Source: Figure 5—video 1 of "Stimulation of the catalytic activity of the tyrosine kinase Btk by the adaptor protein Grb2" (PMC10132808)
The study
The authors rebuild parts of B-cell signalling from purified proteins on supported lipid bilayers and vesicles, and test whether and how Grb2 interacts with Btk and what this does to Btk's activity, movement and location on the membrane.

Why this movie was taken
It is one example from the single-molecule tracking data. There are no cells. His-tagged scaffold protein LAT (Alexa Fluor 555, red) and the kinase Hck are tethered to the bilayer and LAT is phosphorylated. Then 5.8 µM Grb2, 1.45 µM SOS-PRR (proline-rich region of SOS) and 1 nM full-length Btk labelled with Cy5 (green, sparse enough to see single molecules) are added and left for 1 h to promote formation of condensed-phase LAT domains. Other conditions, not shown here, lacked SOS-PRR or both Grb2 and SOS-PRR. Single view, two-channel overlay, fluorescence microscopy at the bilayer (TIRF). Tracking movies used 20 ms exposures; the playback timing of this file is not stated, and many frames are repeats. The methods differ on whether these bilayers also contained PIP3. Scale bar 5 µm.

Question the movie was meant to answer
How do single Btk molecules move on this membrane, and how do their position and movement relate to the distribution of LAT?

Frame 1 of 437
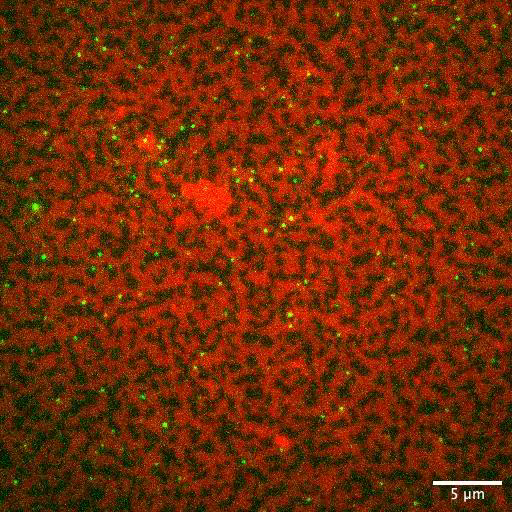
The system is a minimal signalling membrane: phosphorylated LAT, tethered to a fluid lipid bilayer, forms condensates with Grb2 and SOS-PRR. In other work, Grb2's SH2 domain binds LAT phosphotyrosines while its SH3 domains bind proline-rich SOS, so multivalent crosslinks gather LAT into dense domains. Btk, a B-cell kinase, normally reaches membranes when its PH-TH domain binds PIP3. Its own proline-rich region could also bind Grb2's SH3 domains, linking it to LAT. Whether PIP3 is present here is uncertain, so the route of recruitment is open. The experiment asks whether single Btk molecules follow the LAT domains, and whether LAT slows or confines them.

LAT has already separated into a connected, LAT-rich network threaded by LAT-poor gaps roughly a micrometre or less across, as expected after the hour's incubation. A larger, brighter patch about 3–4 µm wide probably holds more LAT, though a bilayer irregularity is possible. Btk is on the membrane as sparse spots, probably mostly single molecules; one much brighter spot may be a cluster. Some Btk overlaps LAT-rich regions, but other spots lie in gaps or at their edges, and the large patch is not obviously enriched. One frame cannot show binding or mobility.

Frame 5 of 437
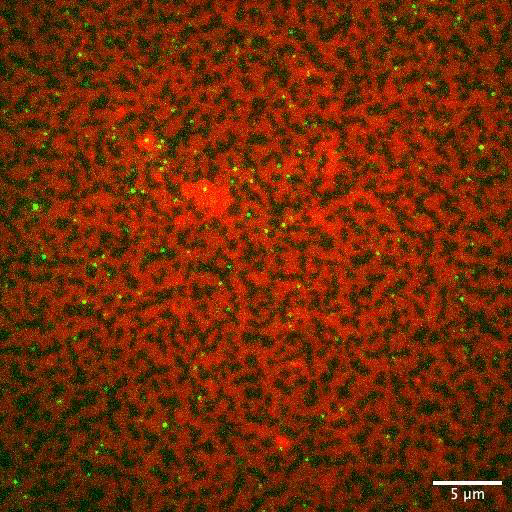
Btk now separates into two behaviours. Many molecules hold their positions, including those in and beside the small LAT-rich patch and several others along LAT-rich strands. Elsewhere spots have vanished, appeared or shifted, many of them in LAT-poor gaps. This fits Btk diffusing faster, or binding only briefly, where LAT is sparse, and being slowed where LAT is dense, probably through Grb2 bridging its proline-rich region to LAT. The split is imperfect: several bright spots, including the possible cluster, stay put outside obvious LAT-rich areas, so some Btk may be aggregated or stuck to bilayer defects.

A Btk spot stands out on the large LAT patch where only a faint trace was visible before, so Btk can occupy this patch, though one spot is not enrichment. The LAT layer is the same picture repeated under new Btk images, so it serves as a map but cannot show whether LAT itself moved. From one Btk image to the next, diffusion, unbinding and rebinding, blinking and photobleaching cannot be separated spot by spot.

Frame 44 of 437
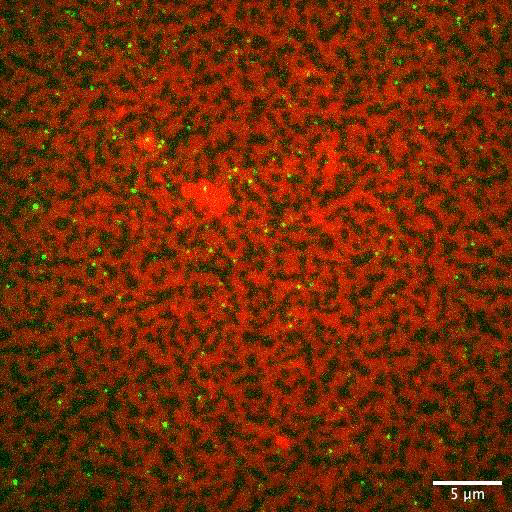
Btk keeps a long-lived, nearly immobile population on the membrane while a second population turns over around it. The pair beside the small LAT-rich patch, the molecule within that patch, and several on nearby LAT-rich strands keep their positions throughout. This persistence fits Btk held in the LAT condensate, probably by Grb2 linking its proline-rich region to crosslinked LAT. Dwell near LAT is not sufficient evidence, though: the possible cluster and other bright spots outside obvious LAT-rich areas are just as fixed, so some are probably aggregated or stuck.

The mobile Btk is concentrated in the gaps. Between successive images, about a quarter of Btk displacements in the LAT-poorer half of the membrane exceed 0.2 µm, against about 2% in the LAT-richer half. Other spots disappear or dim while new ones appear elsewhere, with no net loss. Arrival from solution or lateral movement probably offsets unbinding and bleaching.

On the large LAT patch, the Btk spot fades and returns at the same place, so its earlier brightening need not have been a new arrival; Cy5 blinking or rebinding could explain it.

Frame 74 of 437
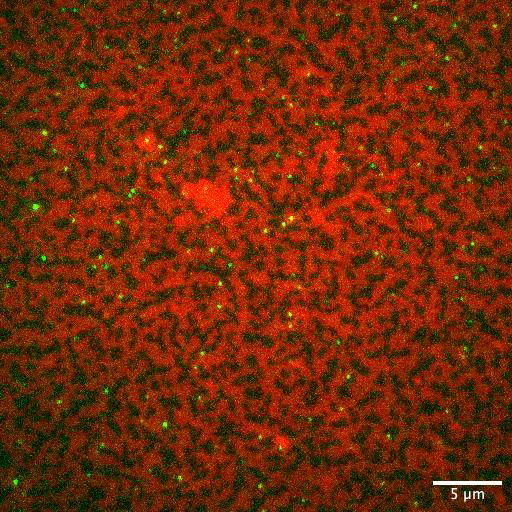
Btk in LAT-poor gaps is moving while Btk on LAT-rich strands mostly holds position. In the gap between the small and large LAT patches, one Btk spot stays put while a close neighbour shifts from one side of it to the other, over roughly half a micrometre. Farther from the patches, another spot, probably the same molecule throughout, wanders about a micrometre near LAT-poor regions. Such short excursions suggest that the surrounding dense LAT network restricts mobile Btk, either as a barrier or by slowing Btk that enters it, but transient binding or successive arrivals could look similar.

Retention near LAT is not permanent. The small LAT-rich patch and two neighbouring spots keep their Btk, but a third neighbour disappears, as does most of a nearby group. The large patch's Btk falls to about half its brightness but is still faintly present at the same site, which looks more like dye dimming or partial dwell than departure. Unbinding, bleaching or blinking could explain the other losses. Elsewhere, new Btk spots appear beside existing ones and remain, consistent with local capture.

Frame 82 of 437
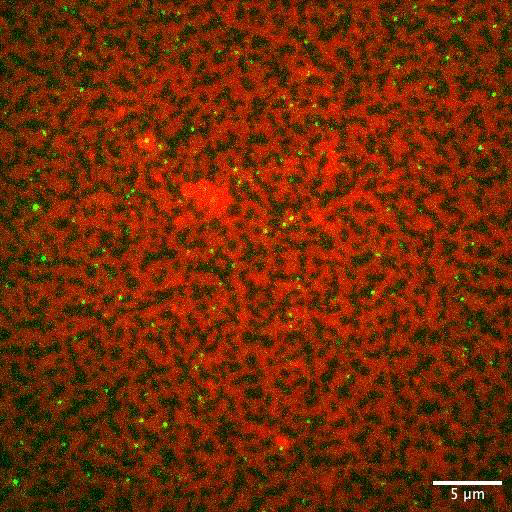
Mobile Btk keeps exploring LAT-poor membrane while a long-lived population remains held. In the gap beside the small LAT-rich patch, a faint Btk spot brightens and shifts by about 0.7 µm, then stays at its new position. Another, left of and below the large patch, moves roughly a micrometre along a LAT-poor gap in two successive, similarly directed displacements. If each is one molecule, this suggests Btk moves through the gaps between dense LAT strands and pauses intermittently; unbinding followed by a nearby arrival is an alternative.

Btk in the small patch, its two remaining neighbours, a row of three to the right of the large patch and the possible cluster all hold position. The row of three lies on LAT-rich strands, which fits retention by LAT, whereas the cluster does not, so LAT is not the only cause. Other spots vanish or appear, so turnover continues. The interval adds only two new Btk images, so spot persistence cannot be converted into a binding lifetime.

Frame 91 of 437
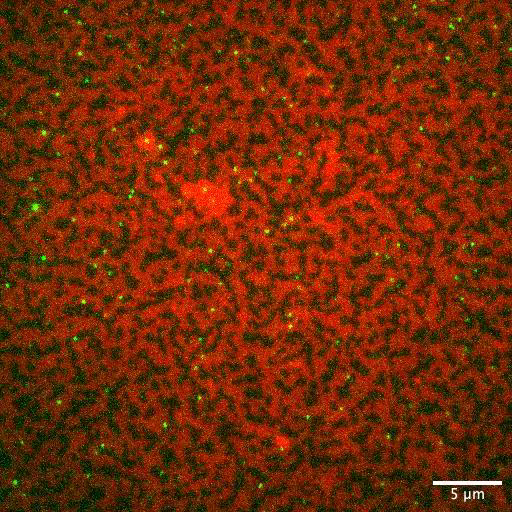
Btk keeps turning over, and its two mobility classes persist. The molecules in and beside the small LAT-rich patch, the row of three near the large patch and the possible cluster all stay in place, so retention remains durable but not exclusive to dense LAT.

Several fixed Btk spots dim and then recover at the same position, both on LAT strands and in gaps. That favours Cy5 blinking or rebinding at a persistent site over true escape, so a vanished spot cannot simply be counted as unbinding. The large patch again carries a distinct Btk spot, at the same site as before, confirming that dense LAT is accessible to Btk.

The Btk that had run along the gap below and left of the large patch turns back: it is seen about 0.7 µm nearer its starting point and then holds. Reversal fits diffusion inside a LAT-poor gap rather than directed travel, provided it is the same molecule. One member of a close pair shifts a short distance and stays there. New spots appear in scattered places, probably by arrival from solution or lateral diffusion.

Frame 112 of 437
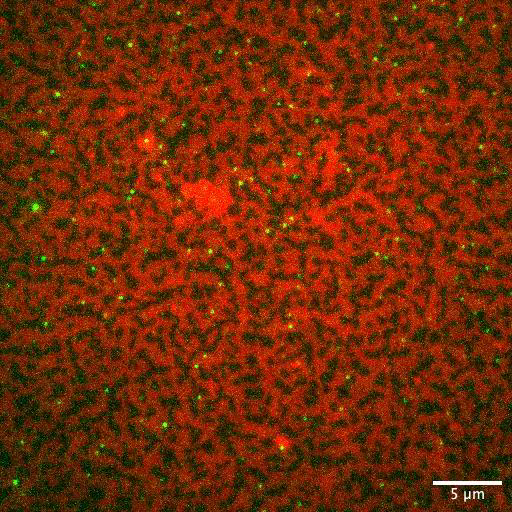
Btk keeps alternating between short displacements and pauses, almost entirely in LAT-poor membrane. One Btk in the LAT-poor region beside the small LAT patch stays put, then shifts about 0.6 µm and remains there. Another, in a gap farther out on the opposite side of that patch, moves about 0.5 µm and then holds. This stop-and-go motion fits mobile Btk being transiently captured, although loss of one molecule and arrival of another nearby could look the same.

In the close pair between the two patches, which also lies in LAT-poor membrane, one Btk is fixed while its partner changes position but stays within roughly 0.7 µm. The partner is probably confined by the gap or repeatedly rebinding.

Btk in the small patch, its two neighbours, the row of three and the possible cluster all persist. In the large patch one central site is repeatedly occupied and then falls back to a trace at the end of the interval, so occupancy there is intermittent, or its dye blinks. Spots elsewhere continue to appear and vanish.

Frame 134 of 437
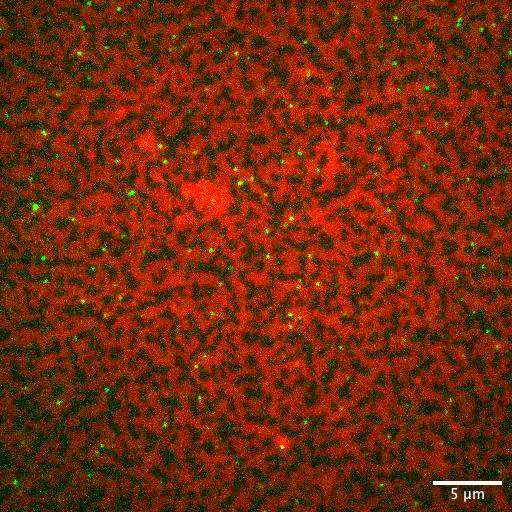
Btk's retention at the small LAT-rich patch ends early in this interval. The molecule that had held there since the start of the movie keeps full brightness until it vanishes between one image and the next, and it does not reappear, while its two close neighbours stay. Release into solution, rapid escape along the membrane or Cy5 bleaching could explain this. Its sustained absence makes a brief blink less likely, and an abrupt loss fits a single molecule. Because the LAT picture is not updated, a local change in the condensate cannot be checked directly, though the neighbours' persistence argues against a wide disassembly.

The large LAT patch briefly regains a bright Btk at its usual central site, then shows only a fainter one about a micrometre away. Both sites have been used before, so two molecules at two fixed sites fit better than movement within dense LAT.

In the close pair between the patches, the partner again changes position around its fixed companion until the two blur into one spot, still consistent with local confinement or rebinding. The possible cluster persists and other Btk spots turn over.

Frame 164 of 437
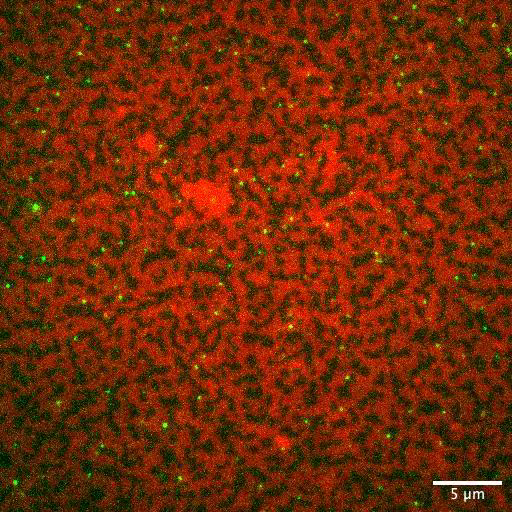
Confined motion is clearest in the close Btk pair between the two LAT patches. One molecule stays fixed while its partner moves from below-left of it to directly below, then to about 0.5 µm beside it, merging with it in between. Repeated returns make a chain of unrelated arrivals less likely. The excursions are also far longer than a Btk molecule, so direct binding between the two cannot explain their full extent. The partner is probably corralled in a LAT-poor pocket, or samples a local membrane defect.

Retained Btk persists next to the small LAT patch, in the row of three and in the possible cluster. The small patch itself remains empty, favouring loss or bleaching of its Btk over a short blink. The large patch shows Btk on and off at the same central site and at a second one about a micrometre away, so these look like fixed sites with blinking or rebinding. Elsewhere one member of a long-held pair vanishes while the other remains, and new spots appear in LAT-poor membrane.

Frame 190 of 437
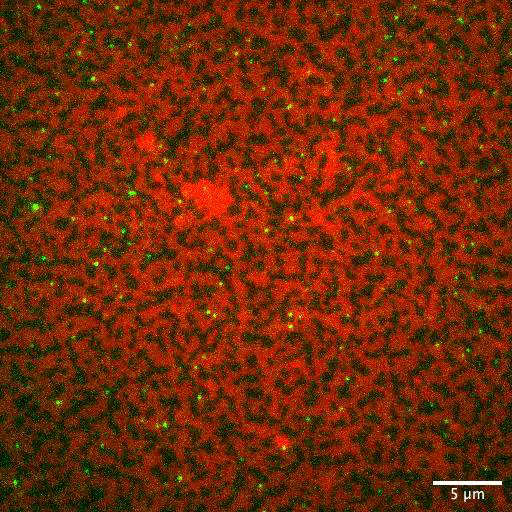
Btk is still being gained and lost one spot at a time, and the moves between pauses remain in the gaps. In the LAT-poor gap below and left of the large patch, a Btk spot drifts about 0.6 µm in short steps, pauses roughly 1.2 µm from an already retained Btk, and is then lost; by the end two other spots have appeared in the same area. This looks like diffusion with brief capture, though exchange of molecules or recovery from a dark dye state is possible.

Loss occurs too: the group just right of the large patch thins, and one member of a spaced pair far to its left vanishes. On the large patch, the central Btk site lights up briefly, while the site at its left edge is occupied on and off and is bright at the end. Occupancy of dense LAT therefore recurs at fixed sites rather than accumulating.

The close pair's mobile partner again swings below and beside its companion, within about 0.7 µm, before nearly merging with it, strengthening the case for confinement. The companion itself dims and recovers in place. Both neighbours of the small patch and the possible cluster persist.

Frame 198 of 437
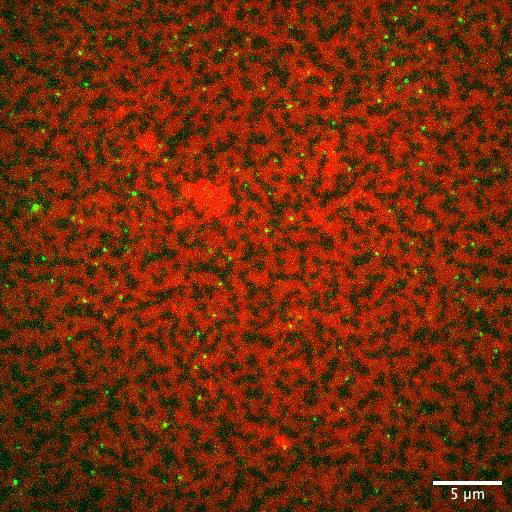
Btk continues to move stepwise through LAT-poor membrane. Beyond the small LAT patch, on its side away from the large one, a spot shifts about 0.65 µm in two similarly directed displacements and ends in a LAT-poor gap. This fits one molecule diffusing, although replacement by nearby arrivals remains possible.

In the close pair between the patches, an elongated double signal becomes one compact spot. The mobile partner has overlapped its companion, left, bleached or gone dark, so confinement cannot be judged from this moment alone.

Local gain and loss continue. Between the possible cluster and the large patch, a long-held Btk acquires a neighbour about 0.6 µm away that then stays, while a spot roughly 2 µm beyond it vanishes. Btk at the large patch's left edge fades out, again giving no sign of accumulation in dense LAT. The small patch's two neighbours and the possible cluster persist.

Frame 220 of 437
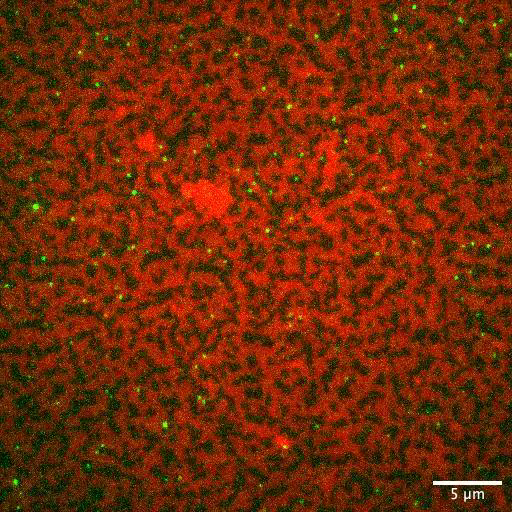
Mobile Btk is travelling through LAT-poor membrane in small, successive steps while retained Btk turns over one molecule at a time. Well above the possible cluster, a Btk spot dims, brightens again and ends about 0.8 µm from its start, creeping in one direction over the later part of the interval. If it is one molecule, this is slow, hindered diffusion rather than a single hop between traps; a short run in one direction does not imply directed transport.

Between the patches, a faint Btk spot brightens about 1.3 µm from the close pair's fixed member and holds. That exceeds the partner's earlier range, so the partner may have escaped its pocket, but local arrival is equally plausible.

Below and left of the large patch, two retained Btk spots vanish, one after blinking back, and another appears and stays. The large patch again shows only transient Btk. The small patch's neighbours and the possible cluster persist.

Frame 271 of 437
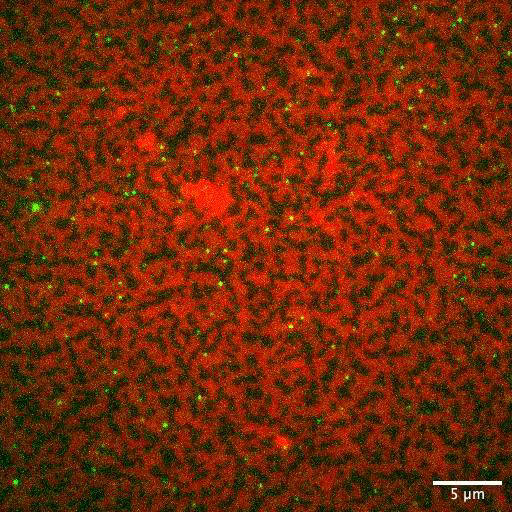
Confinement of the mobile Btk between the patches now looks stronger. A single compact spot elongates and separates again into the fixed companion and its partner. The partner then stays about 0.4–0.7 µm away, to the side of and below its companion. The earlier merging was therefore probably overlap or a dark dye state, although a new molecule could have taken the same place. The fainter spot about 1.3 µm away coexists with the resolved pair for much of the interval, which weakens my suggestion that it was the escaped partner.

Above the possible cluster, the creeping Btk shifts another 0.5 µm or so, partly back and forth, then holds and dims. This returns to stop-and-go motion and gives no sign of sustained directed travel. Below the large patch, a new Btk spot appears and later recurs at the same position, consistent with local capture plus blinking or rebinding.

The small patch's neighbours and the possible cluster persist. The small patch stays empty; the large patch is occupied on and off and ends with a faint Btk at its left edge. Across the field the split holds over this longer stretch: large displacements are about 1% of Btk steps in the LAT-richer half of the membrane and about a quarter in the poorer half, so LAT density does predict where Btk moves, even if it does not decide the fate of each molecule.

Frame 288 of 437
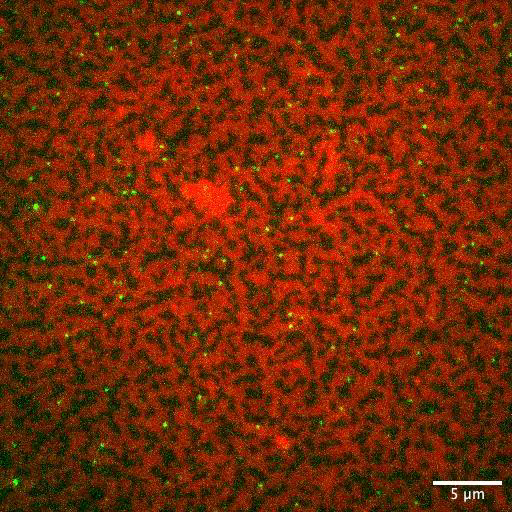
Btk keeps returning to a few preferred sites while its mobile molecules make short excursions. Midway between the possible cluster and the large LAT patch, a faint Btk sits on LAT-rich membrane; a second, brighter one appears about 2 µm away while the first is still there, shifts slightly and is lost, and by the end the first site is bright again. The two are present together at one point, so this is two molecules and dye recovery or rebinding at a persistent site, not one that left and came back.

In the close pair, the partner stays mostly on one side of its companion, about 0.6–0.7 µm away, so it is paused here rather than roaming. In another pair, below the possible cluster, one Btk holds while its neighbour shifts about 0.5 µm late in the interval, so small hops beside a fixed molecule are not unique to the first pair.

Just below the large patch, an extra Btk spot appears beside a retained one, shifts in small steps and dims, which looks like brief capture. The large patch's central site shows only faint Btk.

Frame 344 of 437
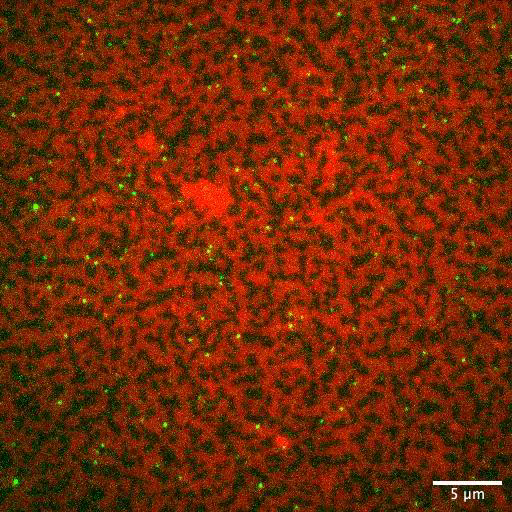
Btk between the two patches now ranges more widely than the earlier pair measurements suggested. The fixed companion stays put while its partner moves from about 0.65 µm to roughly 1.0 µm away early in the interval, then remains near that new position. A third Btk, fainter at first, persists in the same area. The earlier 0.6–0.7 µm limit was therefore probably a temporary stopping distance rather than the edge of a pocket; a larger LAT-poor area with several binding sites fits better, though molecules could have exchanged.

Dense LAT of the large patch now holds Btk for longer. At its central site a Btk is seen in one image after another through the middle of the interval and is bright near the end, before fading. At its left edge another Btk appears, is briefly joined by a separate spot about 0.9 µm away, and stays at its own site late in the interval. Both being visible at once makes two sites more likely than one molecule sliding along the condensate boundary. Below and left of that patch, another Btk appears, shifts about 0.5 µm and settles back, again suggesting transient local capture.

The small patch's neighbours and the possible cluster persist, apart from a brief dark moment in one neighbour.

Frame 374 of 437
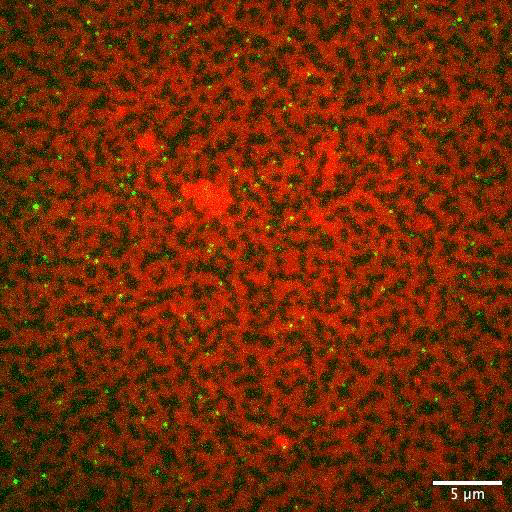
Btk can dwell within the dense LAT of the large patch and at its border. One molecule near the patch centre, at the site occupied before, holds position through several successive images while other Btk spots change, then is only a trace at the end. At the patch's left edge another Btk is present in every image of the interval, the steadiest occupancy seen there. Grb2-mediated retention is plausible, but two sites are not enrichment, and unbinding, bleaching or blinking could explain the central spot's fading.

Between the patches, the partner stays about 1.0 µm from the fixed companion, and the third Btk brightens and remains nearby. Three neighbouring positions held together fit a membrane region with several binding sites better than one molecule circling a single trap.

Below and left of the large patch, a Btk spot appears about 1 µm from a retained one and recurs there, while below the patch one member of a close pair vanishes late. The small patch's neighbours and the possible cluster persist.

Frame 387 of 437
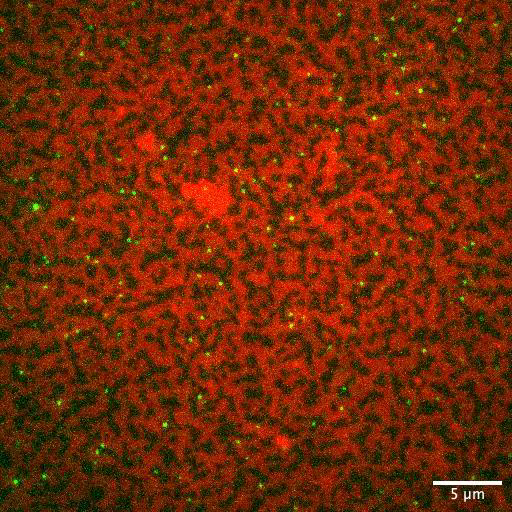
Btk's local trapping region between the patches loosens during this interval. The fixed companion, its partner and the third Btk all hold their places at first, then the third is gone and the partner has shifted about 0.4 µm, ending nearly 0.9 µm from the unmoved companion. This fits Btk pausing at separate weak sites and hopping between them, although loss and rebinding within the group could look the same.

Dense LAT again retains a Btk: a small spot brightens at the same central site of the large patch and stays through the later images. A single faint molecule supports accessibility and brief dwelling, not enrichment.

Below and left of that patch, faint Btk gives way to two spots about 0.6 µm apart, suggesting arrival and capture. Just below the patch, a closely spaced pair becomes one, by unbinding, departure, bleaching or blinking. The small patch's neighbours and the possible cluster persist.

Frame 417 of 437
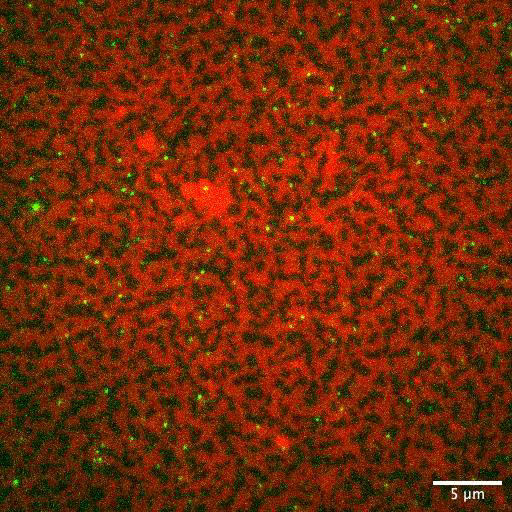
Btk keeps returning to preferred sites rather than leaving them for good. Between the patches, the fixed companion and its partner stay resolved, and the third Btk comes back in the first half of the interval at its old position, about 1.3 µm from the companion, and is still present at the end. After the loosening noted before, this supports a region with several binding sites, although the refilling could be rebinding, a new arrival or dye recovery.

The large LAT patch behaves similarly. Its central Btk flickers between faint and undetectable for much of the interval, then shines brightly at the same position, so one site in dense LAT is reoccupied or its dye blinks.

Well below and right of that patch, three Btk sites lie close together on LAT-rich membrane. Late in the interval one of them darkens as another, about 0.9 µm away and faintly present before, brightens. This looks like a hop, but both sites were already occupied earlier in the interval, so alternate blinking of retained molecules explains it better. Below the large patch, a Btk spot appears about 0.6 µm from a retained one, and another nearby vanishes.

One neighbour of the small patch dims, while the possible cluster persists.

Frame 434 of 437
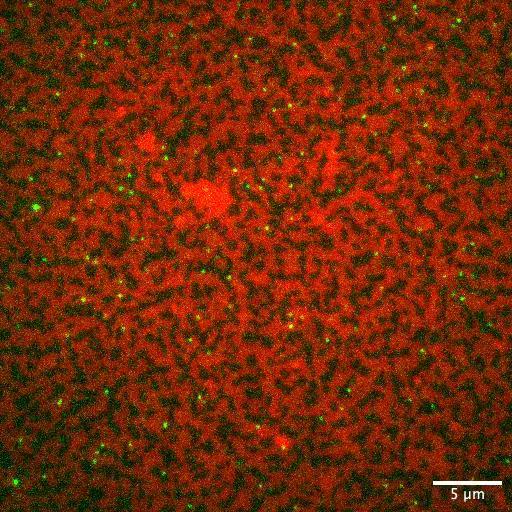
Btk on dense LAT blinks in place while Btk in LAT-poor membrane still moves. Well below and right of the large LAT patch, the three closely spaced sites on LAT-rich membrane are all lit together again, each at its old position, so the earlier exchange of brightness between them was blinking or rebinding rather than a hop. Below the large patch, by contrast, a Btk appears in a LAT-poor area, moves about 0.7 µm, then holds. That fits diffusion interrupted by transient capture, although exchange of molecules could mimic it.

The bright Btk within the large patch drops to about half its brightness or less but stays faintly visible in each image, fitting dye dimming or brief unbinding rather than final departure. Between the patches, the three Btk spots dim and recover close to their earlier positions; dye blinking or rebinding at persistent sites would explain this. The small patch's neighbours and the possible cluster persist.

Near the movie's end, Btk still shows retained and mobile populations, with no progressive accumulation in the large patch. Displacements above 0.2 µm remain about ten times commoner in the LAT-poorer half of the membrane than in the richer half. Since the LAT picture is not updated, this continuing match is the only sign that the real network still has the same layout.

